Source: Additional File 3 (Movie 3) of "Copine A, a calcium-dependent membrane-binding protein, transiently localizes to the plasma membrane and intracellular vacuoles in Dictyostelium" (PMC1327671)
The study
Copines are soluble proteins with two C2 domains (a calcium-dependent phospholipid-binding motif) and an A domain. The authors identify copine genes in the amoeba Dictyostelium discoideum and characterise one of them, cpnA, partly by following a GFP-tagged version of its protein in cells.

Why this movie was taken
It is one of several live recordings of starved cells, which enter a developmental programme. It shows a single cell of the NC4A2 strain (called wildtype) expressing GFP-CpnA, with GFP at the N-terminus, above the level of the native protein. The cell was starved for 4 h in buffer on a glass-bottom dish; no other treatment is mentioned. Single panel, greyscale: brighter means more GFP-CpnA. There is no second marker for membranes or organelles. Laser scanning confocal, 60x water-dipping objective, one image every 2.5 s; 26 frames, so about 1 min. No clock or scale bar is visible in the frames supplied.

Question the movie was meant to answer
Where is GFP-CpnA in a living starved cell, and does its distribution change over time?

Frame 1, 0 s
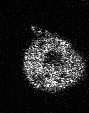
This starved Dictyostelium amoeba holds its copine A mainly as a soluble cytosolic pool. CpnA has two C2 domains and an A domain. In other C2 proteins, calcium bound to the C2 loops lets the domain dock on acidic phospholipids, so a rise in cytosolic calcium can move the protein from cytosol to membrane within seconds and a fall can release it. The A domain probably binds partner proteins, which CpnA could then bring to that membrane. By about 4 h without food, Dictyostelium cells are typically gaining the cAMP signalling that drives aggregation, and cAMP can trigger calcium entry. Imaging every 2.5 s tests whether GFP-CpnA stays soluble or changes compartment; calcium itself is not reported.

At the start GFP-CpnA fills the cytoplasm throughout the rounded cell body, with no continuous bright rim to suggest recruitment to the plasma membrane; the fine mottling is largely detector noise, so it is not evidence of vesicles. The protein is depleted from one large, roughly round compartment near the cell centre, probably the nucleus, though a vacuole is possible without a second marker. The cell also extends a thin, tapering projection containing GFP-CpnA, either a filopodium-like protrusion or a retraction fibre.

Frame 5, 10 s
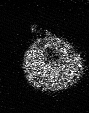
GFP-CpnA remains a soluble cytosolic pool through these first 10 s. It still fills the cell body and forms no rim at the plasma membrane and no bright organelle that lasts from one image to the next. Because C2 domains can dock within seconds of a calcium rise, the cell probably had no rise large enough to recruit CpnA in this plane, although a brief or weak binding could be lost in the noise.

The central compartment stays depleted and in place, and its small changes in outline do not exceed the flicker between images. This persistence fits a nucleus, but 10 s is too short to exclude a slowly filling contractile vacuole.

The cell body neither advances nor changes shape much. The projection's far end stays put while its link to the body becomes faint and a small point stands out at the cell edge beside it, so it looks less like one tapering process than first described. A fixed end suggests attachment to the glass, or simply a slender process partly leaving the focal plane.

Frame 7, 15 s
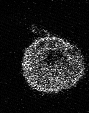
GFP-CpnA now starts to leave the cytosol for the plasma membrane. At 12 s the protein still fills the cytoplasm without a rim, but by 15 s a thin, brighter edge follows much of the cell's perimeter while the interior dims. The gain at the edge with loss inside suggests that existing protein is redistributing, since new synthesis could not act within 2.5 s, whereas diffusion across an amoeba can. A substantial pool remains soluble, so recruitment is partial. A focus shift could sharpen the edge, so later images must confirm it.

Because the rim is not confined to one side, the trigger is probably cell-wide: perhaps a cytosolic calcium rise, spontaneous or cAMP-driven, that lets the C2 domains dock on acidic phospholipids of the inner leaflet.

The central compartment stays depleted and gains no distinct rim of its own. The projection again reaches the cell edge, so its apparent break at 10 s was probably weak signal or focus.

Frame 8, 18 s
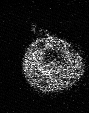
CpnA returns to the cytosol, so its membrane binding in this plane lasts only about one imaging interval, a few seconds. The bright edge that followed much of the perimeter at 15 s is gone by 18 s, and the interior has brightened again almost up to the cell boundary. Loss at the edge with gain inside mirrors the earlier step and fits release of existing protein. The cell's outline and depleted compartment change little, which argues against a large focus shift, but with the rim clear in only one image, a small shift is not excluded; a repeat would settle it.

Such quick reversal suits C2 domains that let go of phospholipids as calcium falls, so the cell probably had a short calcium pulse that its pumps cleared. That remains inference.

The short bright streaks in the cytoplasm resemble the noise and do not establish binding to an organelle. The central compartment still excludes most CpnA, and the projection stays in place.

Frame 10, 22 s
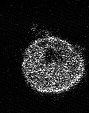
GFP-CpnA docks at the plasma membrane a second time. The protein is still spread through the cytosol at 20 s, but by 22 s a bright edge lines most of the perimeter while the interior dims, the same paired gain and loss as at 15 s. This repeat, with the cell's outline nearly unchanged, makes real translocation more likely than a focus shift, and shows that CpnA released after the first event can probably bind again.

The rim is brightest on the side away from the projection and patchier elsewhere. Local differences in calcium or acidic phospholipids could cause that, but so could a tilt of the membrane relative to the focal plane. A second brief calcium rise is the simplest trigger. The two recruitments lie about 7 s apart, too few to establish a rhythm.

Much CpnA stays soluble, and the central compartment remains depleted without a rim of its own, so detectable docking favours the plasma membrane. The projection stays in place, and the cell does not visibly move with the recruitment.

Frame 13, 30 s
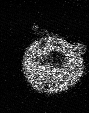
GFP-CpnA completes another round of membrane binding and release: it has largely left the membrane by 25 s, lines much of it again at 28 s, and is back in the cytosol by 30 s, with the interior bright up to the cell boundary. Three recruitments strengthen the case for reversible translocation. They are about 7 and then 5 s apart, but sampling every 2.5 s is too coarse to time them well. Brief calcium pulses, acting on C2 domains that bind and let go quickly, could still drive this, but a separate cAMP response for each round is unlikely. In other work, cAMP-evoked calcium peaks at about 12 s and takes up to 50 s to subside (PMC13696953), and CpnA then stays on the membrane for about 15 s (PMC6048903), much longer than these visits.

Meanwhile the cell pushes out a small, blunt bulge on the flank beside the older projection. It was only a faint haze at 22 s and is filled with GFP-CpnA by 30 s. It is probably a pseudopod or bleb, though part of it may have entered the focal plane. Soluble CpnA would enter any such protrusion, so this does not show a role in making it.

The depleted compartment looks broader and slightly displaced, so movement through the plane or vacuole filling both remain possible.

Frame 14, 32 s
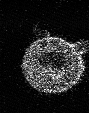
GFP-CpnA moves to the plasma membrane a fourth time, about 5 s after the third recruitment. A thin bright edge again lines much of the cell body while the cytosol, full and bright at 30 s, dims. Recruitment is partial, strongest on the flank facing the new bulge and patchy opposite it. Repeated calcium pulses could still drive this, but CpnA now switches state in successive images, so sampling every 2.5 s may miss events and cannot give the true interval.

The cell extends the bulge further outward, to the limit of the imaged area, and its interior stays dimmer than the body. A bright border continues across its base, perhaps CpnA on membrane folded or overlapping there. Growth within seconds suits a bleb or fast pseudopod, but actin is unlabelled. Earlier recruitments preceded the obvious bulge, so docking does not require it.

The depleted compartment contrasts less with the dimmer cytosol and gains no rim; its identity remains open.

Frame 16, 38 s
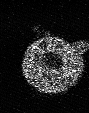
GFP-CpnA comes off the plasma membrane after its fourth recruitment, but its return to the cytosol is slower to show than before. By 35 s the rim has faded to patches while the interior is still as dim as at 32 s; only by 38 s is the cytosol bright again almost to the cell boundary. Release may therefore have been incomplete at 35 s, or a small shift of the cell through the plane hid the gain. No new rim forms in these two images, so the image-by-image alternation has paused and the recruitments are irregular at this sampling. If calcium pulses drive them, the cell probably had none large enough at these moments, though a brief one between images could be missed.

GFP-CpnA now fills the bulge, and the bright border across its base has disappeared along with the rim. That fits CpnA leaving membrane there, with cytoplasm continuous between body and bulge. The bulge persists after release, so it does not need visible CpnA docking to be maintained.

The central compartment again stands out as a compact, rounded area, so its breadth at 30–32 s probably did not reflect steady vacuole filling. This favours a nucleus without proving it.

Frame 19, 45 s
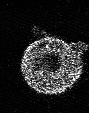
GFP-CpnA stays soluble through 42 s, then docks at the plasma membrane for a fifth time. By 45 s a bright edge lines much of the cell body, clearest on the flank away from the bulge and along the opposite lower flank, while the deeper cytosol dims. The preceding gap, about 12 s since the 32 s recruitment, is much longer than the earlier 5–7 s, so the events are irregular. If calcium drives them, the pulses probably became less frequent, or some were missed between images. The pause did not end the response: the soluble pool could still bind.

The bulge and projection persist through both states, and the bulge dims at 45 s with the cytosol, as expected if they share a pool.

The depleted area stays compact until 42 s, then widens away from the bulge with a dim, partly filled extension. A neighbouring vacuole, organelle movement or a slight focus change could explain this; no distinct rim forms around it.

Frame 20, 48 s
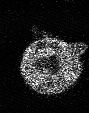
GFP-CpnA lets go of the plasma membrane again within one imaging interval, ending the fifth recruitment. The edge seen at 45 s has broken up into scattered bright patches no stronger than the cytoplasm beside them, while the deeper cytosol brightens. This recovery shows that the interior dimming at 45 s was not bleaching or loss of protein, and fits CpnA moving back into the soluble pool. Release remains fast after the longer pause, as expected if C2 domains unbind soon after a calcium pulse is cleared, though calcium is still inferred.

The bulge brightens with the cell body, supporting a shared cytosolic pool, and now looks more tapered; one image cannot tell reshaping from a slight focus change.

The depleted area keeps its dim extension away from the bulge after release, so the extension is not simply a product of the recruited state. A second organelle beside the probable nucleus, or out-of-focus cytoplasm overlapping its edge, could explain the partial signal.

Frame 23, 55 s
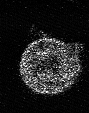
GFP-CpnA stays soluble through 52 s and then docks at the plasma membrane for a sixth time. By 55 s a thin, beaded bright edge follows the flank beside the older projection and the opposite lower flank, while the cytosol dims. This comes about 10 s after the fifth recruitment, so the last two gaps are both longer than the earlier 5–7 s. If calcium pulses drive docking, they have probably become less frequent, though sampling could still hide brief ones. The soluble pool evidently remains able to bind.

The cell begins to draw the bulge back: between 48 and 55 s it loses its tapered tip and becomes about a fifth shorter. Its signal falls by about as much as that of the cell body over the same time, as expected if they share a pool, so there is no sign that the bulge alone loses CpnA. Part of the shortening could still be movement out of the focal plane.

The depleted compartment shrinks and loses contrast by 52 s, while the cytosol is still bright, then looks broad and diffuse at 55 s. It has probably shifted partly out of the plane; because that began before the rim appeared, a focus change alone does not readily explain the recruitment.

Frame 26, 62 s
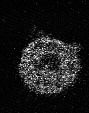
GFP-CpnA lets go of the plasma membrane after the sixth recruitment and forms no new rim to the end of the recording. The beaded rim of 55 s breaks up by 58 s into scattered edge patches, which persist without joining through 60 and 62 s. Unlike the earlier releases, the interior hardly brightens at 58 s and then dims further, so protein returning to the cytosol is not clearly seen here; bleaching or the cell leaving the plane probably masks it. If calcium drives docking, the cell had probably cleared its last pulse, but three quiet images are too few to say the response has stopped.

Over the minute, CpnA is mostly soluble and visits the plasma membrane six times, irregularly, each visit clear in only one image and so probably shorter than 5 s. This fits quickly reversible C2 binding, but without calcium or membrane markers neither the trigger nor some focus contribution is settled.

The cell continues to withdraw the bulge, now about a third shorter than at 48 s, and the body has shifted slightly away from that side, by about a twentieth of its diameter since 38 s. The central compartment regains contrast at 60–62 s, so its fading at 52–58 s was temporary, as a shift in plane would give. It is still most likely the nucleus.

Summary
This starved Dictyostelium amoeba keeps GFP-CpnA mainly as a soluble cytosolic pool and sends part of it briefly to the plasma membrane. For the first 12 s the protein fills the cytoplasm and is depleted from a central compartment, probably the nucleus. It then forms a rim at 15, 22, 28, 32, 45 and 55 s, covering roughly 60% to nearly all of the measurable perimeter. The interior dims by up to about 20% and usually recovers when the rim goes, so existing protein probably moves between the two compartments. Recovery lags at 35 s and is not clear after 55 s. Each rim is clear in one image, so a visit probably lasts under 5 s. The gaps range from about 5 to 12 s, and the cell ends with three images without a rim (58–62 s).

Calcium is the likely but unmeasured trigger. In companion recordings, cells bursting in water hold GFP-CpnA on their membranes, whereas cells bursting in EGTA lose it without leaving bright membranes. A cAMP response for each visit fits poorly: in other work CpnA stays on the membrane for about 15 s after cAMP, often too weakly to see (PMC6048903), and the calcium rise takes up to 50 s to subside (PMC13696953).

Between about 22 and 32 s the cell extends a bulge, a pseudopod or bleb. It persists through later binding and release, then shortens by about a third from 48 s, while the body shifts slightly away from it.

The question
The movie answers this partly. GFP-CpnA is mostly cytosolic and largely excluded from the central compartment (0, 18 and 62 s), and its distribution does change: it lines much of the plasma membrane at 32 s and nearly all of it at 45 s, then leaves the membrane. Six rims, most with paired edge gain and interior loss, make reversible translocation convincing. The thin projection does not fade at these moments, which argues against focus alone, but the depleted area looks somewhat larger in the rim images, so small focus changes may contribute.

The movie does not show what triggers binding, how long each visit truly lasts, or whether CpnA visits small organelles, because calcium and membranes are unlabelled, the noise is high and images come every 2.5 s. It shows one overexpressing cell, so native behaviour and frequency remain untested.

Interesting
1. The rim appears along much of the perimeter within one interval, without a lasting polarity. The signal may be cell-wide rather than a local front-edge cue (moderately sure). Faster imaging with a calcium reporter could reveal waves, and calcium chelation or C2 mutations should abolish docking if calcium drives it.

2. CpnA forms no clear rim around the central compartment when it binds the plasma membrane, although in two companion starved cells it also brightens internal structures during a stronger recruitment. The plasma membrane may offer preferred lipids or partners here, or these weak events may hide organelle binding in the noise (low to moderate confidence). Nuclear, endosomal and phosphatidylserine or PIP2 markers, and truncations lacking the A domain, could test this.

3. At 32 s a bright border crosses the base of the new bulge, whose interior is dimmer. A companion starved cell shows a similar border beneath a fresh protrusion during a recruitment. CpnA could be on overlapping membrane, or retained near old cortex beneath a bleb (low confidence). Imaging actin and a membrane marker in three dimensions would distinguish these, and cpnA-null cells would show whether bulging needs CpnA.

